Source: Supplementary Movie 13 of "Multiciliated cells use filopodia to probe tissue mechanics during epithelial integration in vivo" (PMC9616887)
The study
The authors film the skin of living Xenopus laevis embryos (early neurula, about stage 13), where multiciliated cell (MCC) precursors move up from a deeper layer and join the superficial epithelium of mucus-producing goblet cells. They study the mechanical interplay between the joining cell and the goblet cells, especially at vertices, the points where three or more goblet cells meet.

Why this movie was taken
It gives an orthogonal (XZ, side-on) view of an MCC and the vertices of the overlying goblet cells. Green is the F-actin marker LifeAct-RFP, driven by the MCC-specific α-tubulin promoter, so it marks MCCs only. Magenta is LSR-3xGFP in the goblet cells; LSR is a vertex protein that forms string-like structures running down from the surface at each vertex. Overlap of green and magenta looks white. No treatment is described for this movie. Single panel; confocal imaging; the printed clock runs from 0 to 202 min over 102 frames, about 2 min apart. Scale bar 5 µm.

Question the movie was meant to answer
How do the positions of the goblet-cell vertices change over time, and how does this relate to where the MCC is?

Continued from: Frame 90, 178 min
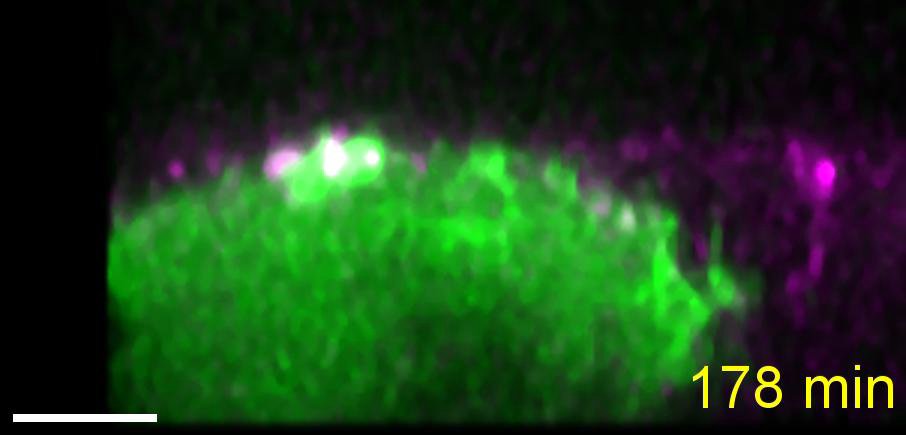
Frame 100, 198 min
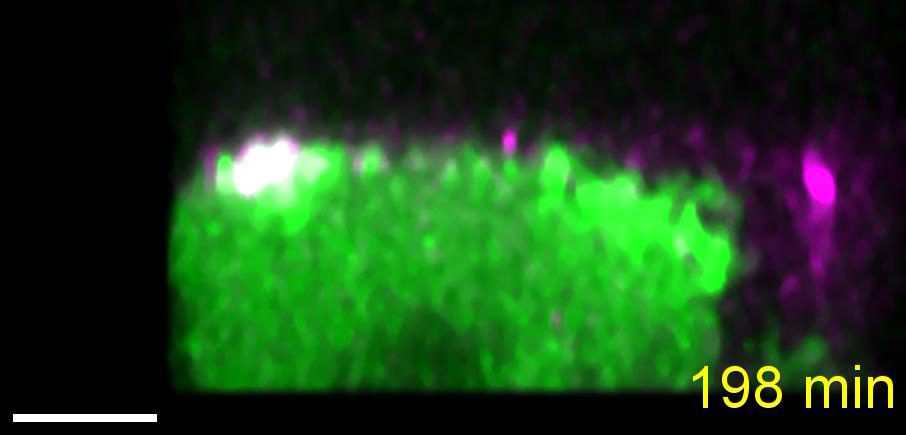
The MCC now gathers its held vertices into a tight group beneath the goblet surface. The outer and first vertices close from just under 2 µm to about 1 µm by 192 min, then can no longer be told apart. A further LSR spot on the near side, probably another vertex or its string, gains LifeAct at its lower edge by 184 min, approaches from about 6 to under 2 µm, and abuts the group by 198 min.

A dense actin mass some 3 µm deep forms below the group at 194 min, then shrinks, leaving an intense LSR–LifeAct patch. Actomyosin is probably pulling several goblet-cell corners toward a higher-order vertex, the kind of site where MCCs in this skin are known to anchor before inserting [PMC12274442]; no opening is visible yet.

At 182 min the far shoulder sends a roughly 4-µm process almost to the far string, advances beneath that vertex at 184 min, then retreats and ruffles. The uncaptured vertex recedes to about 19 µm from the group, its string lengthening again, consistent with selective traction.

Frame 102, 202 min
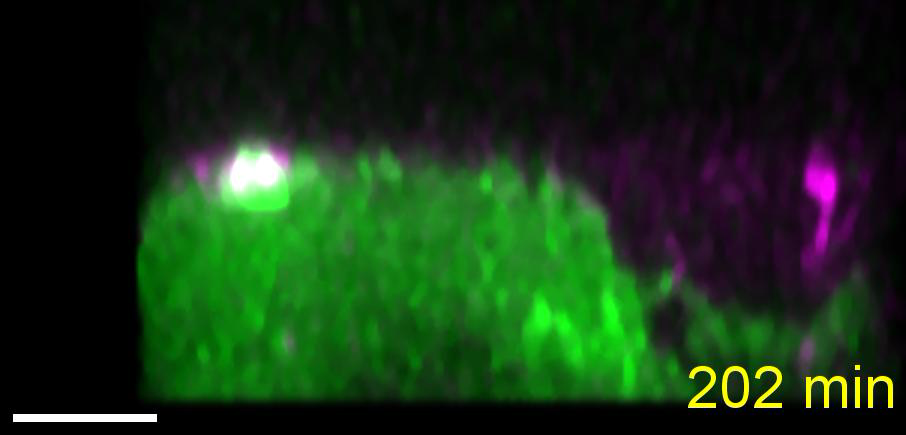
The MCC finishes the movie concentrated on its captured corners while it gives up the far side. The LSR–LifeAct patch tightens from an irregular mass into a rounded cap about 2 µm wide, with actin cupping its underside and its top level with the goblet surface. Two LSR spots about 1 µm apart are resolved inside it, and fainter LSR remains roughly 2 µm away on the near side, so the corners are close but not fused. They are probably held together by actomyosin tension, on the verge of a higher-order vertex; no opening is visible.

The far shoulder's dense actin shrinks to a strip by 200 min and is gone by 202 min, as that edge retreats about 4 µm into a smooth slope. Deep actin streaks remain, and fainter LifeAct under the far vertex may be a neighbouring MCC. That vertex ends unheld, 19–20 µm from the cluster. Overall, convergence follows sustained MCC grip, although passive goblet-cell rearrangement is not excluded.

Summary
Goblet cells seal the embryo's skin, and an MCC must enter where their corners meet. At 0 min four LSR strings hang from intact goblet-cell vertices, with no MCC body in view and only a faint LifeAct patch under one of them. Actin processes touch that string from 2 min, and by 18 min a LifeAct-positive dome lies beneath the vertices. The MCC probes several strings with short-lived protrusions (28–56 min) and climbs to about 1.5 µm below the surface.

It first engages the two vertices flanking it, which close from about 13 µm to 4 µm by 90 min. It then loses the far one: the LSR strand toward it is gone by 102 min and, after a brief last approach at 104 min, that vertex recedes despite later reaches. The MCC instead holds the outer and first vertices, which close to about 3 µm by 146 min and, after touching and easing apart at 164–170 min, to about 1 µm by 192–202 min beneath an actin cap. Actomyosin pulling through the strings probably drives this; myosin was not imaged here, though another film of this study shows a myosin reporter gathering at an MCC's leading edge. No apical opening is visible, so insertion is not seen to finish.

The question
The vertices move, and their movement depends on contact with the MCC more than on simply lying above it. Flanking vertices converge during engagement (0, 56 and 90 min). After contact is lost, the far vertex retracts from the first: from about 4 µm at 104 min to 6 µm at 114 min, 11 µm at 146 min and 19–20 µm at 202 min, farther apart than at the start. The held pair closes over the same frames from about 7 to 3 to 1 µm. At 152 min the far vertex overlies the MCC's shoulder yet still recedes. In an en-face film of the same study, a goblet junction likewise shortens while an MCC lies under both its ends and lengthens again after the cell leaves one of them.

The movie answers how positions change clearly, but the cause only partly. Some movement preceded the arrival of the cell body, the outer vertex separated at times despite contact, the far vertex ends beyond its starting distance, and one XZ section cannot exclude goblet-cell rearrangement or out-of-plane motion.

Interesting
First, the MCC appears to switch partners, releasing the far vertex at about 100–104 min and closing the outer–first pair instead. It may compare vertices by stiffness or adhesion; later work describes MCCs as probing junction mechanics and anchoring at high-order vertices of increased tension [PMC12274442]. Confidence is moderate, from one cell. Laser ablation of a held vertex, with full 3D tracking, would test whether the MCC redirects its pull.

Second, LSR strings change shape with actin contact: one lengthens to meet an actin tip at 2 min, a nearly horizontal strand forms at 80 min, and a compact patch at 96–98 min later becomes upright again. Strings may be reversible, load-bearing handles. Confidence is moderate, because strings can leave the section. Cutting a string and measuring recoil, or depleting LSR only in goblet cells, would test this.

Third, a second LifeAct-positive profile, probably another MCC, apparently meets the first at 118–120 min below the far vertex and seems to send a thin process toward that vertex at 130 min, just before it shifts about 1 µm farther away. Neighbouring MCCs might compete for vertices or repel each other. Confidence is low. Mosaic two-colour labelling and removal of one MCC would test it.

